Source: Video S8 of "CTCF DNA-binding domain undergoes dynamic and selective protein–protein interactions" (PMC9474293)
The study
The authors examine the DNA-binding domain (DBD) of the insulator protein CTCF, including the cancer-associated variant R377C, using live-cell imaging, purified proteins and single-molecule DNA curtains.

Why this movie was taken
It is part of the comparison of wild-type and R377C DBD on DNA. No cells are present. Many lambda DNA molecules are aligned side by side in a flow cell and appear as parallel vertical lines in one wide, short panel. DNA is stained with the green dye YOYO-1; the methods describe no fluorescent tag on the protein. Imaging is by TIRF microscopy (488 nm), 100 ms exposures at 1 s intervals. The methods give a buffer wash of 120 s, then 1 µM protein for 90 s, both at 0.4 mL/min; where these fall in the movie is not marked. No clock or scale bar is visible in the frames supplied.

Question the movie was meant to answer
How do the DNA molecules look over time as the protein solution is washed through?

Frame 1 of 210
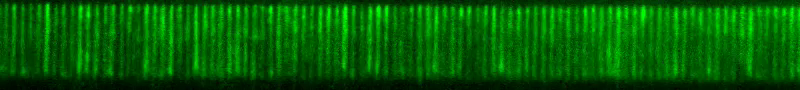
These are naked or nearly naked lambda DNA molecules, each about 48.5 kb, stretched in parallel and stained with the intercalating dye YOYO-1. In standard DNA curtains, one end of each molecule is held through biotin-streptavidin to a fluid lipid bilayer. Flow pushes the molecules against a nanofabricated barrier and draws them out into the evanescent field; whether the far ends are also anchored here is not stated.

CTCF's DBD is an array of eleven zinc fingers, several of which read base-specific contacts in the major groove. R377C lies within this array. The protein carries no tag, so its action must be inferred from the DNA: bridging or bending could shorten or condense a molecule, while dye displacement could dim it without shortening it.

At this point the DNA is extended. Nearly every molecule spans the same length from a shared, slightly brighter edge, probably the barrier, to a common far limit, and none has collapsed into a compact spot. Staining varies between neighbours and along single molecules, perhaps because some positions hold more than one DNA or because the DNA fluctuates out of the field. This looks like the pre-protein state, probably during the buffer wash, and gives the baseline for any compaction.

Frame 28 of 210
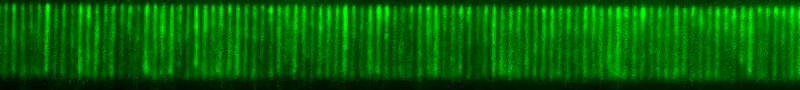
The DNA stays fully extended across this interval, about 27 s at one frame per second. The far limit of the array does not move, and no molecule shortens, gathers into a spot or steadily dims, so neither compaction nor clear dye loss has begun. That fits a continuing buffer wash with little or no DBD bound, though binding that leaves both length and staining unchanged would be invisible here.

The interval does help separate the two kinds of uneven staining noted at the start. Bright patches within a single molecule appear, shift and fade between samples a few seconds apart, which suggests thermal motion and flow carrying stretches of flexible DNA nearer to or farther from the surface, rather than protein fixed at particular sites. Differences between neighbouring molecules largely persist, so they more probably reflect how many DNA molecules share a position or how much dye each carries.

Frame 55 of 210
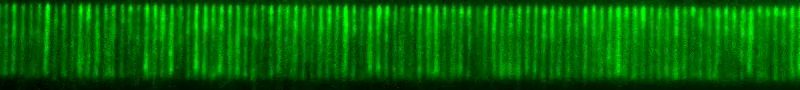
The DNA still shows no response that can be assigned to the DBD. Over these 27 s the far limit of the array holds its position, and brightness along the molecules only fluctuates, with no lasting dimming and no condensed spot. One frame at about 41 s is blank, but the molecules have the same length and staining on either side of it, so it reports a missed exposure and not a change in the DNA. This suggests that the buffer wash is continuing, or that any bound protein has not changed DNA length or staining.

The stability is a useful control. About 55 s of illumination and washing have not obviously bleached or stripped the YOYO-1, and no molecule has visibly snapped back from a light-induced break, so a later abrupt shortening or dimming would be harder to blame on these causes alone.

One refinement to the baseline: a few weakly stained molecules are distinct only in the half nearer the presumed barrier and stay that way throughout. They may be broken, shorter DNAs, or their outer parts may sit farther from the surface. Either way, they should not be counted later as compacted by protein.

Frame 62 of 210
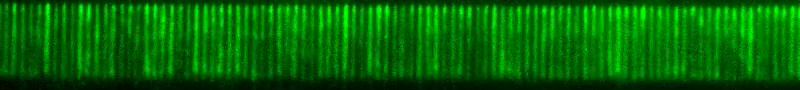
The DNA molecules remain extended, and nothing over these 7 s can be assigned to the DBD. Their far limit stays in place, neighbouring molecules keep their relative staining, and none shortens progressively or draws into a lasting compact spot.

The second-by-second view supports thermal and flow-driven motion as the source of the patchiness. In the outer halves of several molecules, brighter stretches change position or fade from one second to the next, without growing or moving steadily toward the presumed barrier. A protein-made condensate would be expected to persist and take up DNA length, so these stretches are probably flexible DNA moving within the evanescent field.

The simplest reading is still a protein-free wash, although sparse DBD binding that alters neither DNA length nor dye would look the same.

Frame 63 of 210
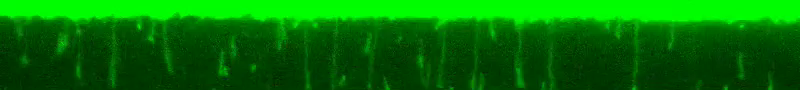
Most DNA molecules lose their extended form within a single 1 s step, probably because the flow that stretched them has stopped. The parallel array is replaced by an intense, ragged-edged band reaching only about a fifth of the former DNA length from the presumed barrier, so most molecules have recoiled together toward their tethered ends and their far ends were not firmly anchored. Crowded, slack DNA close to the surface would make the band bright, though it is saturated and its DNA content cannot be read. Scattered strands and short pieces remain beyond it, some reaching past the usual far limit; these may be held to the surface, or may be DNA that was out of the evanescent field while flow ran.

Stopping flow is a known way to make curtain DNA shrink back to the barrier and show that it is held at one end [PMC10195810]. A companion curtain recording from this study shows the same collapse early on, long before its DNA condenses lastingly, which suggests a handling step. DBD bridging or bending could also shorten DNA, but if recording began with the 120 s wash this is too early for protein, and light-induced breaks would rarely be so synchronous. Re-extension would favour the flow effect; persistent collapse under confirmed flow would favour protein.

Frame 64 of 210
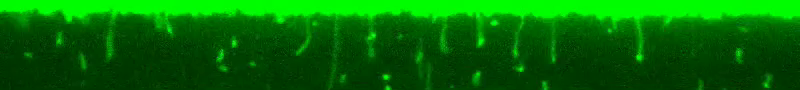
The DNA molecules that were still extended are now retracting, so the collapse takes more than one second and reaches several of the strands left behind. Some that ran nearly the full length now stop partway, and a few end in a bright knob at the free end while the stretch nearer the presumed barrier stays thin. One or two have become bent rather than straight, as expected if flow tension is nearly gone. The dense band also draws closer to the barrier, from about a fifth to about an eighth of the former DNA length.

DNA gathering from its free end, where flow tension is lowest, is how HP1α compacts DNA in curtains [PMC7932698], so the knobs alone would fit a condensing protein. A decaying flow would also let free ends coil first, and the simultaneous recoil of the whole array makes that the simpler reading. Isolated pieces farther out round up into compact spots but stay nearly in place, which suggests DNA held to the surface away from the barrier. My earlier suggestion of surface contacts therefore still fits those pieces, while the strands that shortened must be free at their far ends or have just released.

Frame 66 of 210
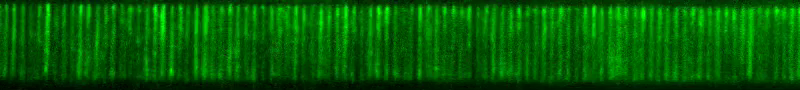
The DNA molecules are stretched out again in parallel, after a last second in which several stragglers shortened further and gathered into compact knobs at their free ends. One second later nearly all are extended, with no obvious knobs, dense band or scattered compact spots left. They now reach about 2.5% farther than before the collapse and are roughly a tenth dimmer, as if the returning flow pulls harder and holds the DNA straighter or farther from the surface.

This reversal weakens the case for DBD compaction. A flow stop and restart is the simplest cause: DNA recoils like a spring and is redrawn by drag. Protein-made bridges would have to release almost everywhere within a second.

The array is not simply the old one resumed. Several positions along the barrier are brighter or dimmer by about 15–20% than before, and gains and losses often lie close together. Slack DNA tethered to a fluid bilayer could slide to a neighbouring barrier position before flow pinned it again, though this is a guess. Such a lasting change argues that the collapse really happened here and was not inserted from elsewhere in the recording.

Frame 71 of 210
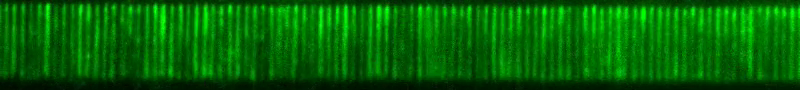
The DNA molecules are relaxing from a slight overstretch. Their shared far limit draws back a little, leaving them about 1.5% longer than before the collapse instead of about 2.5%, while their staining recovers most of the brightness lost at re-extension. This gradual settling fits a flow that restarted strongly and is easing toward its steady rate, so drag tension falls and the DNA lies slightly shorter and perhaps closer to the surface.

Nothing here looks like DBD compaction: no compact knobs form at the free ends, and neighbouring molecules keep the relative staining they had when they reappeared. The outer halves of a few molecules brighten and fade from second to second with no lasting direction, as they did before the collapse.

The slow recovery also supports a real flow stop and restart at this point. Frames misplaced from a later phase would leave the array at its steady length immediately, whereas this DNA carries a mechanical after-effect. If bridges had formed and flow had pulled them apart, free protein would be expected to start re-condensing at least some molecules, unless it had been washed away.

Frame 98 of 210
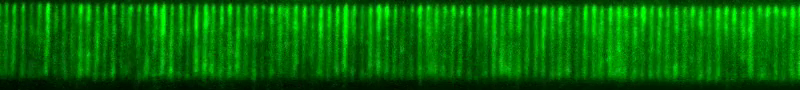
The DNA molecules settle back close to their pre-collapse length within about 15 s and then stay there, with no shortening or lasting dimming that could be assigned to the DBD. The collapse has left no compact remnants and no delayed re-condensation. It has left a mark: at roughly one barrier position in five, part of the DNA stays distinctly brighter or dimmer than before the flow stop, although most neighbours remain recognisable. Equivalent stretches without a flow stop show no such change. This fits tethered DNAs having moved between neighbouring positions while slack, and then being pinned again by flow.

The liveliest DNA is near the free ends, where relative brightness fluctuations are about twice those near the presumed barrier. In one crowded group, a brighter stretch near the far limit repeatedly strengthens, spreads toward the next molecule and weakens, without moving toward the barrier. Drag tension falls to nearly zero at a free end, so thermal wandering should be greatest there; its return to the same place may reflect extra DNA or a transient surface contact. If recording began with the 120 s wash, protein would not yet be due.

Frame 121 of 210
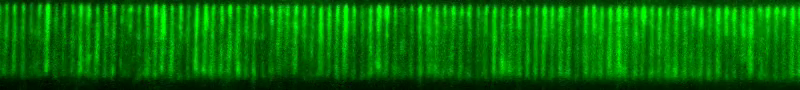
The DNA molecules remain stretched for these 23 s, with no shortening, free-end knobs or lasting dimming to mark DBD action. The far limit of the array holds and the staining pattern across neighbours is retained, so drag on the DNA is probably steady. Overall brightness even creeps up by about 4%, so YOYO-1 loss or bleaching does not dominate; slow dye uptake or a drift in focus or illumination could each explain the rise.

Motion is again confined to fluctuation. One strongly stained molecule brightens near its free end and evens out again within seconds, while the outer part of a weaker neighbour stays faint throughout. Neither draws DNA toward the presumed barrier, as a growing condensate should.

This stretch reaches the nominal end of the 120 s wash, if recording began with it. Protein could therefore be injected about now, though tubing delays arrival; in a similar curtain protocol at 0.4 mL/min, protein reached the flow cell about 30 s later [PMC10195810]. The DNA gives an uncompacted reference just before that point; shortening from free ends under maintained flow would now be more telling than the earlier, reversed collapse.

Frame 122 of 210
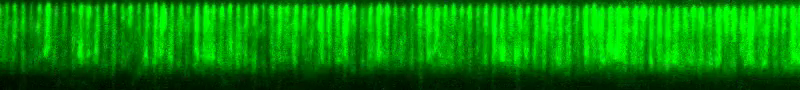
The DNA molecules shorten together within one second of the nominal end of the 120 s wash, most probably because drag on them has dipped. Their shared far limit draws back by about an eighth of their length and becomes ragged, while the anchored edge stays put. Staining rises along the whole length, by roughly a quarter to a third in the half nearer the presumed barrier and less toward the free ends, and neighbouring strands blur together.

This is the first DNA change at a time when protein could be injected. Untagged zinc-finger protein binding at many sites could bend or bridge DNA and take up its length. Yet the timing fits a valve switch better: a dip in flow would lower tension on every molecule at once and let it recoil and wander sideways, before protein has had time to cross the tubing. A companion curtain recording brightens and blurs across its whole array at almost the same second, long before its DNA condenses lastingly. The brightening seems too large for this shortening alone, so DNA settling deeper into the evanescent field, or altered dye emission, probably adds to it.

The retraction is milder than the earlier collapse, as a brief or incomplete interruption of flow would be.

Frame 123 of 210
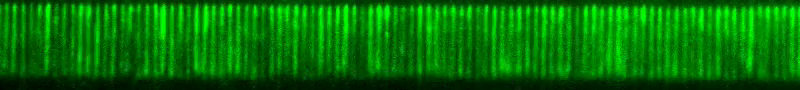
The DNA molecules are almost back at full extension one second later, so the shortening has not lasted and is poor evidence for DBD compaction. They are still about 1.5% short and about 3% brighter than before the dip. Strands that had blurred together are separate and straight again. Bridges or bends made by protein would have had to release on nearly every molecule at once, which is unlikely if 1 µM DBD is arriving.

A brief dip in flow at a valve switch is the simplest cause. Lambda DNA relaxes and restretches in roughly a second or so, and slack DNA can settle nearer the surface and shine brighter, then lift as drag returns. The small remaining shortfall fits DNA still being drawn out; a single misplaced frame would not leave one.

Unlike the earlier, deeper collapse, this dip leaves the staining of individual barrier positions unchanged, as expected if tension never fell far enough for molecules to move along the barrier. DBD may have been injected now, but the DNA does not yet show it.

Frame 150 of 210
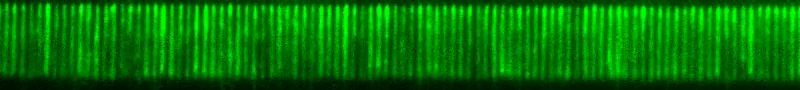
The DNA molecules complete their recovery within about 3 s and then stay fully extended, with no shortening or dimming that could be assigned to the DBD. The far limit of the array holds. Near their free ends, several neighbouring molecules brighten for a few seconds and then even out again, at different times. This fits low-tension DNA wandering in the evanescent field; protein-made condensates should persist, grow and draw in length.

One change does last. About 8 s after the dip, the fifth of one molecule nearest the presumed barrier becomes about a quarter brighter in a single second and stays so. The rest of that molecule keeps its length and staining and its neighbours do not visibly lose DNA, so it has not condensed. A short DNA fragment carried along the bilayer into the same barrier position is the likeliest cause, though this is a guess.

If the dip marked the switch to protein, injection started about 28 s ago and roughly 0.2 mL has been pumped. Protein took about 30 s to reach the flow cell in a similar protocol [PMC10195810], so the DBD may only now be arriving. Otherwise, it is present but leaves length and staining unchanged, or the assumed timetable is wrong.

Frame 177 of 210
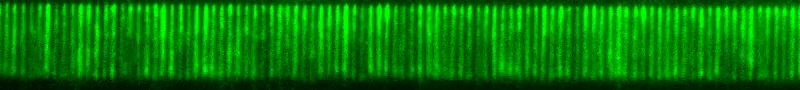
The DNA molecules stay extended through another 27 s, and nothing in their length or staining can be assigned to the DBD. Their far limit holds, neighbours keep their relative staining, overall brightness rises slightly instead of falling, and no lasting knobs form at the free ends.

The clearest local change argues against condensation. On two weakly stained neighbours, short brighter stretches appear in mid-molecule. One then lies slightly farther from the presumed barrier a few seconds later before evening out, whereas a growing condensate should persist and reel DNA toward the tethered end. These are probably slack segments passing through the evanescent field.

If the dip at 122 s marked the switch to protein, protein has been pumped for nearly a minute, about 0.37 mL. That should exceed a 30 s tubing delay, but the silence is not yet decisive: in a companion curtain recording from this study, lasting bright spots appear on the DNA only about 65 s after the matching dip. Either this DBD can bind without shortening stretched DNA or displacing much YOYO-1, or its effect is not yet due. About 33 s remain to distinguish these.

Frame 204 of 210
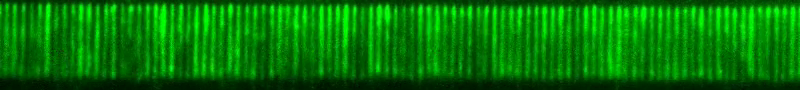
The DNA molecules remain extended for another 27 s, with no shortening or progressive dimming that could be assigned to the DBD. Their far limit holds, and strongly and weakly stained neighbours keep their ranking. Most local brightening fades within seconds without drawing in length, so it is again probably DNA wandering in the evanescent field.

One exception appears about 6 s before the end of this stretch: a compact spot arises abruptly beside one molecule near its free end and persists. It does not move toward the presumed barrier or take up DNA length, so it is more likely a small particle or a surface contact than a growing condensate, although a first DBD-bound site cannot be excluded.

The wider silence is now informative. About 82 s have passed since the dip at 122 s. A companion recording, at the same delay after its matching dip, already shows bright beads along many molecules, sharper strands and joined neighbours; none of that spreads through this array. The DBD here may bind too sparsely or be unable to bridge DNA. The related mutation R377H weakens CTCF binding to its core site [PMC8629902], so an R377C protein could behave this way, but a protein that never arrived would look the same and the label is uncertain.

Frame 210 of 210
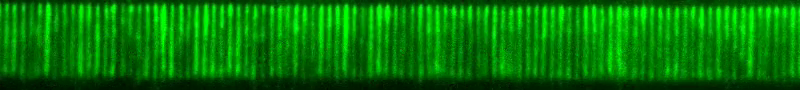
The DNA molecules finish as they spent nearly all of the recording, fully extended and without visible compaction. Over these 6 s their far limit stays put and staining neither fades nor rises steadily. The single spot near one free end persists but stays in place and draws in no DNA, and no other molecule joins it. In one molecule a bright stretch moves and weakens from second to second, as expected for DNA wandering in the evanescent field. Its strongly stained neighbour stays brighter nearer the presumed barrier, with a step partway along, perhaps because a shorter DNA shares that position.

The ending therefore gives no support for array-wide condensation by the DBD. The two earlier retractions both recovered in length and were followed by gradual settling, so they suit flow interruptions better than stable protein bridges. A companion recording that had the same two interruptions ends with beaded, laterally joined DNA, so the curtain method can show condensation on this timescale and this array does not.

That contrast is suggestive, but limited. The injection time is inferred from the second interruption, and if it is counted from the first, condensation would only just be due. Unchanged DNA also cannot tell absent or weakly binding protein from binding that leaves length and staining intact, so it says nothing firm about wild type versus R377C.

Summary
YOYO-1-stained lambda DNA molecules are probably held at one end by a barrier and stretched by flow. Untagged CTCF DBD can be detected only if its zinc fingers bend, bridge or condense DNA, or alter its staining. The molecules stay extended for nearly all 210 s, while overall brightness rises by about a quarter. Brightness also wanders along them, about twice as strongly near free ends as near the barrier, as expected for low-tension DNA moving within the evanescent field. Two interruptions break this. At about 63–65 s most molecules recoil into a dense band at the presumed barrier, while stragglers shorten into free-end knobs. At 66 s the array is redrawn about 2.5% too long, relaxes over about 15 s, and keeps altered staining at roughly one barrier position in five. At 122 s the array retracts by about an eighth and brightens, then recovers within a few seconds. The gradual recoveries favour real flow interruptions over displaced frames. Two local changes last: a brighter barrier-side segment on one molecule from 130 s and a compact, stationary spot near one free end from 198 s. Neither spreads or shortens DNA. One frame, at 41 s, is blank.

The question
Partly. The DNA looks the same before and after the presumed protein switch: extended, with the same far limit and no loss of staining, as frames 98, 121, 150 and 210 show. The collapse would precede protein, and both retractions reversed too quickly and uniformly to suit stable bridges. A companion recording from this study shows comparable interruptions at 43–44 and 123 s, then beads and joined neighbours from about 190 s, so condensation is visible by this method; this array shows none up to 88 s after its own dip. However, injection is unmarked, the protein is invisible and its identity uncertain. The movie therefore cannot show whether DBD bound, or by itself compare wild type with R377C. A protein that binds or bridges weakly would fit, as would one that arrived late or not at all.

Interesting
1. The collapse at 63–65 s leaves a memory: some barrier positions become brighter and others, often nearby, dimmer. Slack DNA may slide along the fluid bilayer to neighbouring barrier positions (moderate confidence that DNA was redistributed; the route is a guess). Stop flow for different times with end-labelled DNA and follow each tether; longer stops should move more molecules, and DNA fixed directly to glass should not move.

2. YOYO-1 staining rises by about a quarter over the recording and does not fall in the presumed protein period. Dye uptake from the buffer is possible, as a similar protocol keeps YOYO-1 in its imaging buffer [PMC10195810], but focus or illumination drift could do the same (low confidence). Repeat with no dye in the buffer, with a fixed intensity standard, and with labelled DBD to measure occupancy.

3. This array stays smooth while a companion array beads and joins its neighbours. If this is R377C, weak DNA binding could prevent bridging; R377H reduces CTCF binding to its core site [PMC8629902]. Confidence is low because protein identity and arrival are unknown. Inject labelled wild-type and R377C DBD at matched concentrations into the same flow cell design and record for longer; an occupancy defect should be rescued by more protein, whereas a bridging defect should not.

